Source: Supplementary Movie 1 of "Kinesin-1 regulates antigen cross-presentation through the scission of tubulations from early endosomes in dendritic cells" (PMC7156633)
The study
The authors use mice lacking Kif5b, the heavy chain of the microtubule motor kinesin-1, in all blood-forming lineages. They test what this motor does in dendritic cells, which take up outside antigen and present it to T cells, and in the traffic of their endosomes.

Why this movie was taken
It is the wild-type control, to be compared with a matching movie of Kif5b-deficient cells. The cells are live dendritic cells grown from mouse bone marrow (BMDCs) with GM-CSF. They were given wheat germ agglutinin coupled to Alexa Fluor 488 (WGA-488, green) for 5 min, then chased for 5 min; at that time most of the label is in early endosomes positive for EEA1. Single panel, green channel only, a small cropped field. Spinning disk microscopy, 63x objective, 50 ms exposure, 37 °C. The printed clock runs from 00:00 to 05:06 min. The frame interval is not stated, and no scale bar is visible in the frames seen.

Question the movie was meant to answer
How do WGA-labelled early endosomes behave over about 5 min in control cells, in position, shape, size and number?

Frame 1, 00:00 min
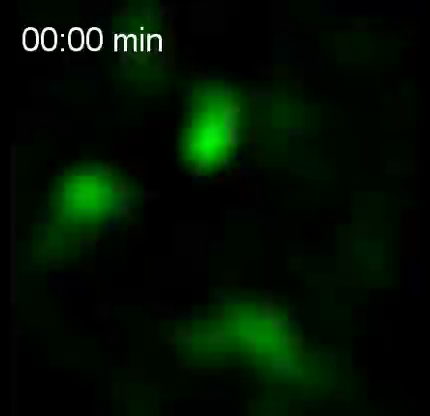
The dendritic cell has just taken surface glycoproteins into its early endosomes, where cargo is sorted for recycling or for degradation and antigen processing. WGA binds sialic acid and N-acetylglucosamine on those glycoproteins and is internalised with them, so after this pulse and chase the signal mostly marks EEA1-positive compartments, although EEA1 itself is not imaged.

In other cells, early endosomes grow by Rab5- and EEA1-dependent fusion and lose membrane through tubules that are pulled out and cut. Dynein carries them toward microtubule minus ends and kinesins toward plus ends, and opposing pulls can stretch or split them. The movie sets the normal behaviour against which loss of Kif5b, the kinesin-1 heavy chain, will be judged.

At the start, WGA is concentrated in three main structures that differ in form. The brightest is a compact oval, its neighbour is rounded with a dimmer extension, and the third is long and bent with a weaker arm. These shapes suggest membrane being drawn into tubules, but closely apposed endosomes below the resolution limit would look alike. Fainter patches are probably lightly loaded or out-of-focus endosomes. A single frame cannot show whether any of them is moving, fusing or dividing.

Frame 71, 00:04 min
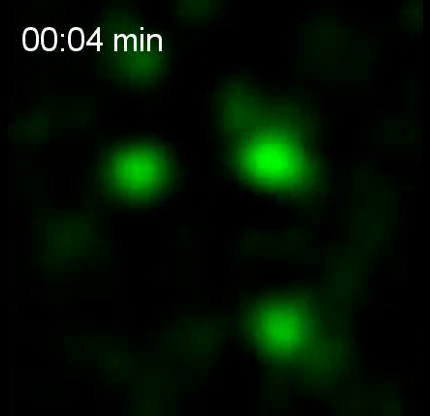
The early endosomes are being pulled out and springing back within seconds, so the elongated shapes seen at the start are short-lived. The brightest endosome stretches from an oval into a two-lobed body, and by 2 to 3 s into a long, curved one about one and a half times its starting length, with one end almost touching its rounded neighbour. By 4 s it has gathered into a bright, compact body with a dim extension. This would fit motors pulling membrane along microtubules until one side lets go and membrane tension draws it back, though no motor or microtubule is labelled. Two endosomes sliding together, or tilting in depth, could look similar.

The bent endosome arches, loses one arm and rounds up, keeping a faint tail. The rounded neighbour also loses its extension, leaving a dim patch where it had been. That could be a severed tubule or a separate endosome, since the faint link was not followed to a clear break. The neighbour travels toward the brightest endosome, but that endosome moves off in the same direction, so their centre-to-centre distance hardly changes. The bent endosome shifts the same way, so drift of the whole cell probably adds to the movement. All three main structures persist, so no fusion or division is established.

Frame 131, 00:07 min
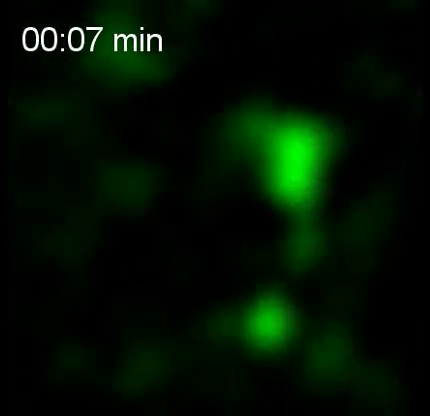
Two early endosomes have come together and probably fused. The smaller one creeps after the brightest until about 6 s, elongating along its path and trailing a dim end, as expected of cargo pulled along a microtubule. It then crosses the remaining gap in well under a second: its own spot is gone, and the brightest endosome has a second lobe on the facing side. The joined body holds as much WGA signal as the two endosomes together had just before, to within a few per cent, so the smaller one has joined the larger rather than dropped out of focus. The lobes quickly become one bright, elongated body, consistent with tethering and Rab5/EEA1-type fusion, though neither protein is seen. Overlap without fusion would add the signals in the same way; staying joined would favour fusion.

The joined body is soon wedge-shaped, with a dim arm and a fainter strand toward the lower endosome, so it may already be pulled in several directions. The lower endosome compacts as its tail becomes a separate dim spot, suggesting tubule fission, although a neighbouring vesicle moving away would look similar.

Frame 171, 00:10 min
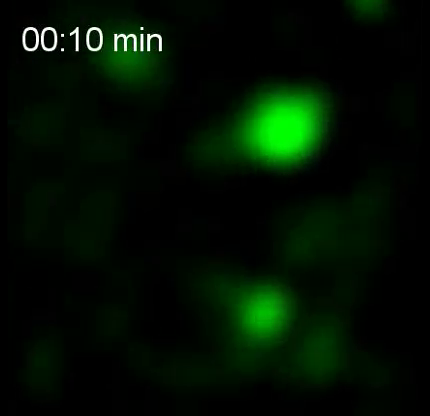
The two early endosomes that came together now behave as one, which strengthens the case for fusion. Within about 1 s the wedge-shaped body rounds up, and it stays a single broad, bright compartment to 10 s with no second lobe. Rounding is what membrane tension would do once the lumens are continuous and pulling eases, though a change in focus could contribute, and the saturated centre could hide a boundary inside.

The fused body still has a dim arm on one side, which shifts angle and length and briefly ends in a faint spot. This is probably a tubule being probed or pulled by motors, or a small vesicle docked nearby; no clear release is seen.

The strand toward the lower endosome is gone by 8 s, just as that endosome shows an extension pointing back toward it. The strand may have been cut and its membrane passed on, but this handover is not resolved. The lower endosome then loses that extension and shows a dim arm on its other flank, so its remodelling continues with little net travel.

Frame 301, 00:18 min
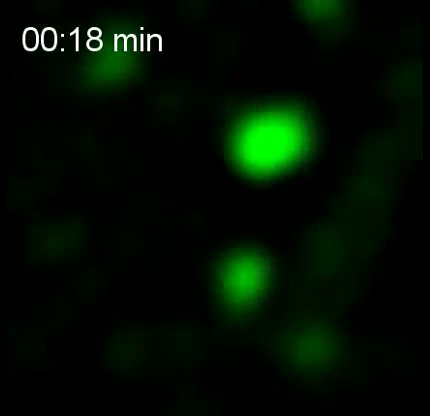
The fused early endosome is pulled out once more and recovers as a single body, which further supports true fusion. By 11 s it stretches away from the lower endosome. By 13 s most of its WGA signal has gathered in the body, leaving a narrower, dimmer arm. That arm shortens at 14 s and is gone by 16 s, with no separate bright piece left behind. This is probably a membrane tubule drawn out by motors that then lost their hold, rather than a completed fission, although a second endosome slipping in and out of overlap could look similar.

A dim arm or docked vesicle on another flank shifts and fades by 18 s, so its release remains unproven.

The lower endosome loses its side arm by 11 s, then creeps toward the fused body, faster in the last seconds. The gap shrinks by roughly a quarter, without contact. Its dim neighbour stays behind, so the two are not moving as one unit. Motor-driven transport is plausible, but cytoplasmic drift could contribute, as the fused body shifts slightly too.

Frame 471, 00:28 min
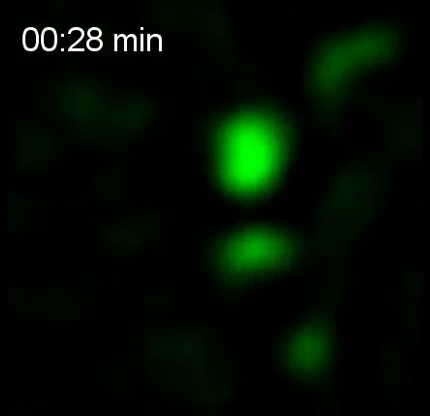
The fused early endosome goes through a second, longer round of extension and recovery, still without visibly dividing. From 20 s it stretches away from the lower endosome. By 25 s a broad, dimmer lobe is clearly set off from its bright body. Signal then rises in the lobe at 27 s, and by 28 s the whole is one compact oval. Motors pulling membrane out and then losing hold would explain this. However, the lobe is nearly as wide as the body, so an endosome docked or overlapping there is a real alternative, and the earlier case for complete fusion is less secure.

The lower endosome and the bright body approach each other, mostly between 22 and 25 s, cutting their centre-to-centre distance by about a third. They stop short of contact, while the lower endosome widens across the line of approach, perhaps pulled sideways. Its dim neighbour again stays behind, favouring local transport over bulk drift. A curved, tubule-like endosome becomes visible nearby at 28 s, by rapid transport or entry into focus.

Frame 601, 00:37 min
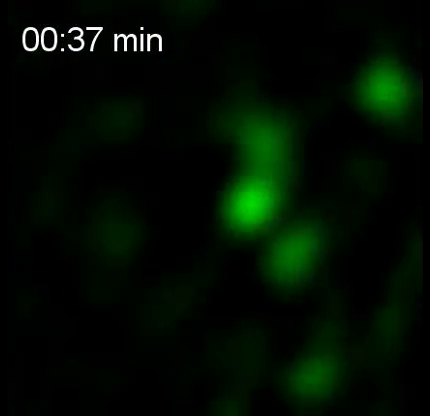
The fused early endosome is drawn out a third time, now in both directions, while it comes almost against the lower endosome without joining it. It stays compact until 32 s, elongates by 34 s, and at 35 s has a dimmer lobe facing away from the lower endosome. By 37 s its bright head has shifted toward that endosome, leaving a long, curved, dimmer arm where the body had been. Opposing motors could do this, or one pull against a tethered end. Two overlapping endosomes sliding apart would look similar, and no break is visible. Its peak WGA signal falls, through spreading along the arm or partial defocus.

The lower endosome creeps closer until 35 s, then slips sideways around the advancing head. Dim signal in the gap at 31 and 34 s does not lead to merger, so proximity alone is not enough for fusion.

The newly visible curved endosome bends and rounds up by 32 s, then stays compact, consistent with relaxation of a pulled membrane.

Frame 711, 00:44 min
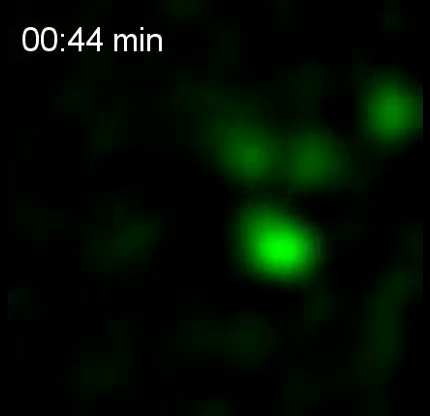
The early endosomes now exchange partners: one end of the stretched body separates while the other joins the lower endosome. The long arm gathers into its own rounded body by 38 s, keeps a faint bridge at 39 s, and stands behind a dark gap by 40 s. This is the clearest candidate for division so far, probably a neck thinned by opposing pulls and then cut. If the earlier union was only docking, though, two endosomes have simply come apart. The separated piece swings back and touches the pair for a moment at about 42 s, then stands apart again, so contact alone did not rejoin it.

The bright head meets the lower endosome at about 40 s, still as two lobes. These become one wedge by 43 s and a compact oval by 44 s, with a higher peak than either partner but no more WGA in total than the two held at 40 s. Pooling of cargo in one lumen would explain this, but overlap would keep the same total. Earlier close contact had not sufficed, so tethering may have been the slow step.

The separated piece dims as a side lobe beside it becomes a second, similar spot by 44 s. It may be splitting again, or another vesicle may have come into focus.

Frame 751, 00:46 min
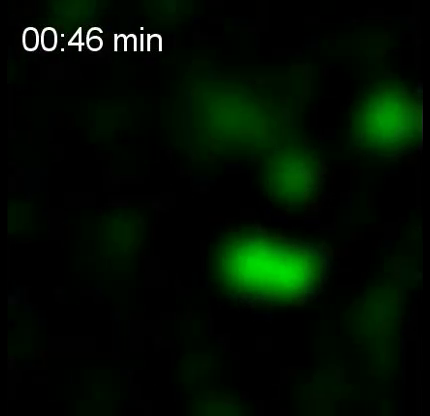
The endosome formed by the latest union is drawn out again, which tests whether it really fused. Within the first second the compact oval widens into a two-lobed body, and by about 45 s its lobes are almost equally bright with a shallow waist between them. The waist then largely fills in, leaving a thick, fairly even bar at 46 s. A single compartment pulled from both ends would do this, and its lower WGA peak would fit the same cargo spread over more membrane. Two docked endosomes that had overlapped at 44 s and are now side by side would fit too, so the fusion is less secure than it seemed.

The two dimmer spots nearby part company. One rounds up and shifts in roughly the same direction as the bright body, without closing on it. The other retreats and becomes broad and faint, probably leaving focus. Their different paths suggest separate vesicles by now, but do not show that one budded from the other. The formerly curved endosome stays round and nearly still, so the remodelling remains local.

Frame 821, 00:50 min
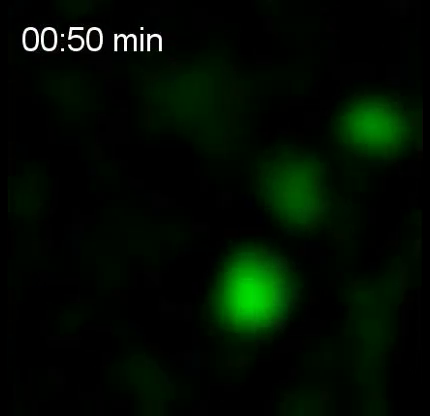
The twice-joined endosome draws itself back into one compact body, which strengthens the case that its lobes share a membrane. The thick bar shortens mostly within the first second, tilts and shortens further, and is nearly round by 49 s, leaving no separate bright piece. Its WGA peak rises as it shortens, as expected if the same cargo is regathered when motors let go and membrane tension takes over. Two docked endosomes rotating until one lies behind the other could also brighten and round up this way. By 50 s the body is slightly elongated across its former long axis, perhaps because pulling now comes from another direction.

The dimmer endosome beside it changes shape repeatedly and briefly shows a faint extension away from the bright body near 50 s, with no clear release. It stays close without joining, and the bright body shifts slightly away at the end. The broad, faint vesicle fades further, in keeping with leaving focus, while the formerly curved endosome flattens and moves a little toward the others.

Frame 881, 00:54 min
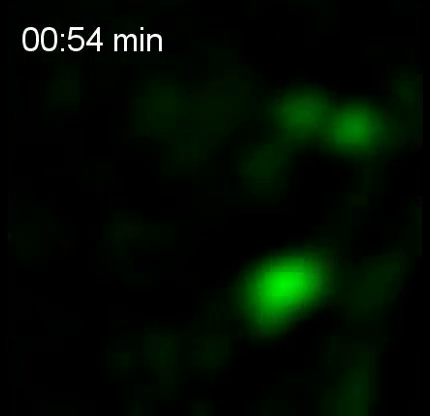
The dimmer early endosome leaves the twice-joined one and takes up contact with the formerly curved endosome, so early endosomes here keep changing partners. The dimmer endosome creeps away at first, then covers most of the remaining distance in under a second at 54 s, which suits motor-driven transport. It leaves a faint patch behind that could be shed membrane or another vesicle. The formerly curved endosome also moves toward it, roughly halving their separation, but two lobes remain, so they are touching or docked rather than proven fused.

Before this, around 52 s, the formerly curved endosome puts out a dim extension on its far side, and by 53 s it is compact beside a faint separate spot. That may be a tubule cut off, though a passing vesicle could look alike.

The twice-joined endosome holds its place until 52 s, then advances with its WGA-rich end leading, stretches into a dimmer bar and regathers by 54 s. Moving and recoiling as one further supports a shared membrane.

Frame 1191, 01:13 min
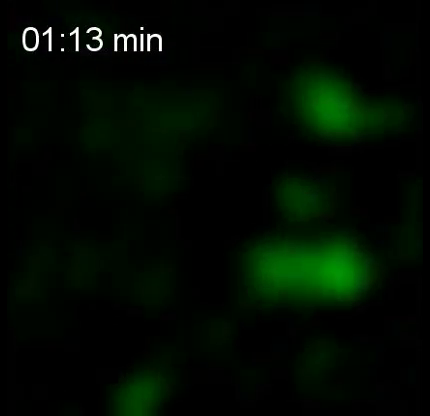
The two dimmer early endosomes separate again before they appear to merge, so the contact at 54 s was only docking. A dark gap lies between them at 57 s. By about 59 s a single elongated body occupies the site, and by 64 s it is compact with one dim arm, consistent with fusion and rounding under membrane tension.

The joined compartment soon sends membrane to the twice-joined endosome. It becomes three-armed at 67 s, and from 70 s its lower arm reaches across the space between them, forming an almost continuous strand at 72 s. Half a second later the strand is broken, and a small piece stands against the flank of the twice-joined endosome, where it rounds up by 73 s. A tubule drawn out and then cut would explain this order, with the piece handed toward a new partner. A carrier that happened to move along the same line is a weaker alternative, because the strand and its break are both seen.

The twice-joined endosome stays compact until 64 s, then turns and lengthens into a two-lobed bar. Its WGA peak falls as it spreads, as expected if opposing motors stretch it. Its total signal also falls by about a fifth, so defocus or some loss of membrane probably contributes. No break is visible in the bar. Another endosome enters from the field's edge.

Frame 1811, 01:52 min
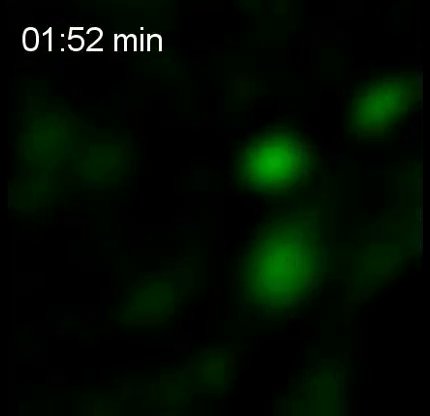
The twice-joined endosome divides in two, the clearest separation of the movie so far. The small dim piece on its flank first becomes a knob, is bridged briefly to the upper compartment at 75 s, and flattens into the bar by about 78 s as the bar's WGA signal rises by about a fifth, consistent with fusion, though refocusing would also raise it. At 80 s the bar is long and even. By 82 s it has narrowed into two lobes, and half a second later its leading lobe has jumped away as a round endosome beside the upper compartment, leaving a shorter oval. The oval keeps little more than half of the bar's signal, and the round endosome accounts for most of the rest. A neck thinned by opposing pulls and then cut would do this, although two long-docked endosomes coming apart would share the signal in the same way.

From then on the oval barely travels, as if tethered or held by balanced motors. The round endosome moves back and touches it at about 88 s. It then fades almost from view at 90 s while the oval gains about a quarter in signal, and the two return toward their earlier levels by 94 s. Brief fusion with cargo passing to and fro is possible, but changes in focus are a simpler explanation.

The round endosome remains close, swings aside by about its own width near 105 s, and returns by 112 s without lasting union, as alternating motors or a flexible tether would allow. It ends brighter as the oval dims, which does not show cargo transfer.

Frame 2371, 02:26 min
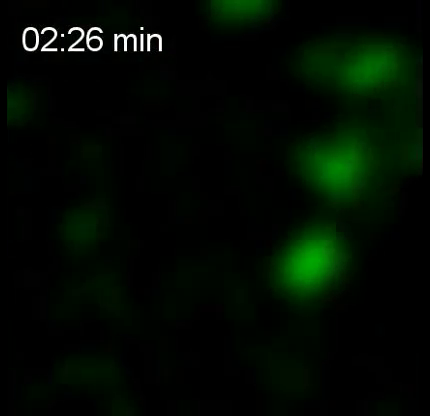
The oval early endosome joins a neighbour and then gives up a similar piece, a full cycle of union and separation in about 15 s. The round endosome becomes elongated at 122.5 s, fades to two faint parts at 123 s, and is back near the same place, brighter, by 126 s, so it most likely left and re-entered focus. It elongates, swings around the oval within about a second near 129 s, and joins it between 131 and 132 s. The joined body is smooth and holds as much WGA signal as the two together had before, so the neighbour has been added to the oval by fusion or close docking.

That body develops a shallow waist by about 140 s, and by 146 s a dark gap separates a bright oval from a dimmer, three-cornered endosome. Opposing motors could have stretched the shared compartment until its neck was cut. The two parts, however, leave with nearly the same shares of signal as they brought, about three fifths and two fifths, which transient docking without lumen mixing would also give. The three-cornered shape suggests pulling in several directions.

From about 113 to 123 s a thin, dim strand runs from the oval's far side for more than two oval lengths, then fades. It is probably a long tubule, or the faint margin of the cell passing beneath the oval. A shorter tail is seen again at 135 s, and no release from it was caught.

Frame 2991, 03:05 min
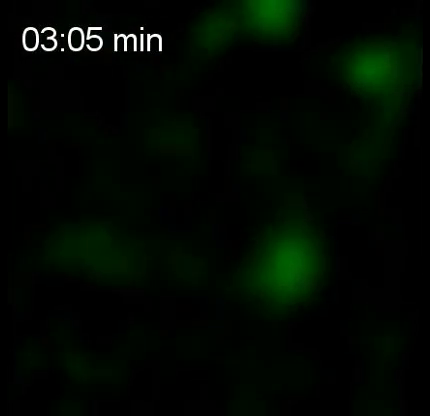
The three-cornered endosome changes partner again: having left the oval, it meets the upper endosome and the two join. It first narrows and lengthens, with dim membrane on both flanks, and shifts until it almost touches the upper endosome at 160.5 s. Within half a second one elongated body stands in their place, brighter than either and holding nearly all the WGA signal of the two, so overlap or fusion is far more likely than loss from focus. The union does not last in this form. At about 164 s the upper endosome falls abruptly to roughly half that signal and puts out a dim arm toward the edge of the field. Part of the joined membrane may have been carried off that way, or one partner may have left focus.

The oval remains a stable, nearly stationary compartment. It extends a thin, dim tail at 159 s, then recovers a compact shape, rounding by 172 s. Its WGA signal falls gradually without a visible release. Bleaching, slight defocus or removal of cargo in carriers too small to see could all contribute.

The upper endosome goes on changing its dim arms. A faint, curved strand runs from it toward a dim patch at 166 s, and a long tail follows a similar course at 185 s. These could be tubules pulled along a persistent track, but faint signal near the probable cell margin lies along the same line. No microtubule is labelled.

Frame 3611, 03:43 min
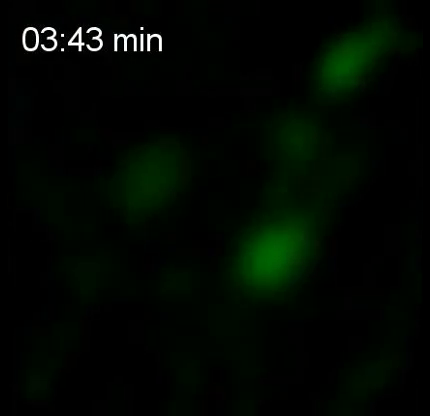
The oval early endosome keeps being reshaped without being moved, as expected of a compartment pulled by weak or opposing motors while still tethered. It lengthens by 198 s, puts out a dim side tail at 204 s, rounds up by 210 s and shows another dim extension on a different flank at 217 s. By 223 s it is a compact oval again, only slightly displaced, and no release is established.

The upper endosome has lost its long tail by 191 s. From 204 s it lengthens, and it keeps a dim trailing arm on the side away from the oval, so pulling there is now more sustained. Diffuse, dim signal between the two from about 197 s sharpens by 205 to 208 s into a spot and a strand, then an elongated body near the oval, then a spot with a faint strand. These could be small carriers or tubules, but transfer between the endosomes is not shown.

A lightly loaded endosome on the other side changes shape and travels past the oval without joining it, so movement continues locally.

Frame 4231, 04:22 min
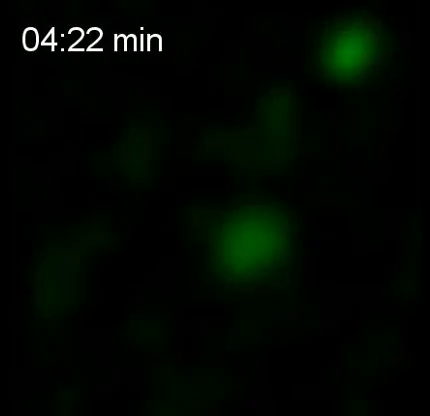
The oval early endosome draws a membrane arm out toward the upper endosome, holds it for about ten seconds and then takes it back, a recoil rather than a completed release. It widens by 230 s and is strongly stretched by 243 s, with most of its WGA in the leading half and a faint strand continuing ahead. By 247 to 249 s the signal has gathered at the rear, leaving a narrower, dim arm, which at times reaches almost to the dim patch lying toward the upper endosome. From 252 s the arm ends in a bead close to the body, as if its neck had narrowed. The bead is never seen to leave: by 257 s it has merged into a pointed corner of the oval, and by 259 to 261 s the oval is compact, with more signal than while the arm was out. Motors pulling a tubule that then lost their hold would explain this order, with membrane tension drawing it back before a cut. A small vesicle docking and fusing, or improved focus, would look similar.

The upper endosome loses its trailing arm in stages and becomes compact and brighter, consistent with regathered membrane or better focus. The lightly loaded endosome on the other side fades, probably leaving focus.

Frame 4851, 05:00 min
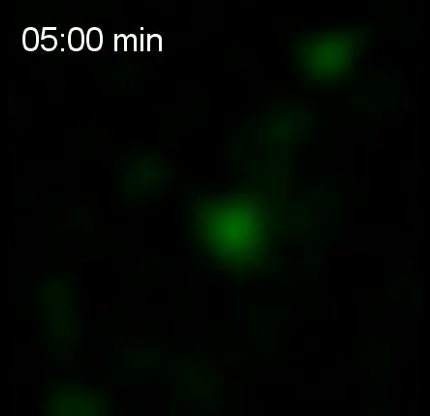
The oval early endosome is pulled away from the upper one and then brought back, so it makes a reversible trip of more than half its own length after minutes of only slow drift. It recedes until 275 s, becoming longer and dimmer with a faint trailing end toward the upper endosome. It then regathers by 281 s and returns just past its starting position by 300 s. Alternating dominance of opposing motors would explain this, as would a pull against an elastic tether; cytoplasmic drift is less likely because the upper endosome does not follow.

The dim, elongated body between them touches the oval repeatedly, near 264 s, near 275 s and most fully at 287 to 291 s, when the oval is also at its broadest and dimmest. At about 292 s the oval suddenly becomes compact and bright while the dim body shortens, and by 300 s only a faint strand and patch remain. The oval's total WGA signal only returns to its level of about 40 s earlier, so lasting delivery of cargo by fusion is not supported. The dim body may partly be the oval's own membrane, drawn out and then regathered; refocusing would look similar.

The upper endosome is three-cornered in several frames from about 284 s and dims slightly, keeping short arms.

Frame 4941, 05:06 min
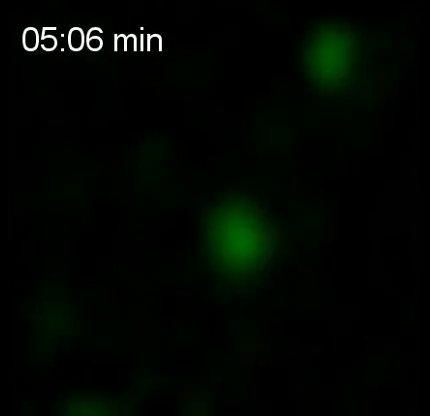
The two main early endosomes end the movie compact and apart, with neither being transported any real distance. The oval has a wedge-like corner until about 302 s, then rounds into a short oval that shifts by only a small fraction of its width. The upper endosome loses its corners, briefly shows a short arm at 304 s, and is a smooth oval by 306 s. This fits membrane tension regathering the endosomes as pulling eases, though tilting or refocusing could contribute.

The dim strand between them comes and goes, then nearly disappears. The oval does not brighten as it fades, so the final seconds add no support for cargo delivery by fusion; loss of focus is at least as likely.

Over five minutes, these control endosomes alternated between stretching and rounding, with repeated contacts and probable unions and separations, mostly early on. The later calm and dimmer WGA signal may reflect cargo leaving, bleaching or defocus. Kif5b's share in this behaviour can be judged only against the deficient cells.

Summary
Dendritic cells sort newly internalised glycoproteins in early endosomes. In other cells, Rab5/EEA1-dependent tethering fuses these endosomes, microtubule motors pull out tubules, and fission releases carriers. Here only WGA cargo is labelled, so the machinery is inferred.

At 00:00 the cargo lay in three main structures, some elongated or bent. Two came together at about 00:06 and rounded up by 00:08. The joined body then stretched and recoiled repeatedly until 00:40, when one end separated and the other met a third endosome, forming a compact body by 00:44. Two dimmer endosomes touched at 00:54, parted, and apparently merged by 01:00; the product sent a strand to the large body that broke at 01:12, leaving a piece there. The large body divided at 01:22 into an oval and a round endosome. The round one probably rejoined it at 02:11, came away at 02:26 and merged or overlapped with the upper endosome at 02:41. Afterwards the oval mainly extended and recovered arms (04:07–04:18), made one return trip (04:22–05:00) and ended compact and dimmer.

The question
The movie answers this partly. Control early endosomes clearly change shape within seconds, move mostly locally, and repeatedly meet and part (00:07, 00:40, 01:22, 02:11–02:26, 02:41). Joined bodies carried about the summed WGA signal of their partners (00:07, 02:12, 02:41), and the division at 01:22 shared out most of it, so these are real gatherings and separations rather than focus changes alone. Whether lumens fused, or endosomes only docked, is not shown. At 05:06 two main compact endosomes remain, besides faint ones at the margins; endosomes entered and left view, so this is no count of net loss. One small field cannot show Kif5b's role.

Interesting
1. Contact did not guarantee merger: close approach at 00:31–00:37 and docking at 00:54 came before apparent unions at 00:44 and 01:00. Tethering or fusion competence may be limiting. In worms, brief kiss-and-run contacts let Rab5 vesicles pass cargo to sorting endosomes (PMC9359993), so short contacts may matter too. Confidence: moderate for delayed union, low for mechanism. Test: load endosomes with two WGA colours, follow content mixing, and perturb EEA1 or Rab5.

2. Extensions often recoiled without scission (00:11–00:16, 00:20–00:28, 00:46–00:50, 04:07–04:18), yet others ended in separation (00:40, 01:12, 01:22). Stretching and cutting could be controlled separately. In the companion movie of nocodazole-treated control cells, the main endosome changes shape and position far less, which supports a need for microtubules, though it is one field. Confidence: moderate for recoil and microtubule dependence, low for what decides scission. Test: fast volumetric imaging with labelled microtubules, then acute dynein or kinesin inhibition and dynamin or actin perturbation.

3. The main oval lost nearly half its signal in one step when it divided at 01:22. Its slow later fading (about a third after 02:26) was matched by the upper endosome, so bleaching or defocus is more likely than selective cargo loss. Both endosomes also drifted slowly the same way, probably with the cell. Confidence: high for the step, low for any maturation. Test: image Rab5, EEA1 and Rab7 with WGA in z-stacks, with bleaching controls.

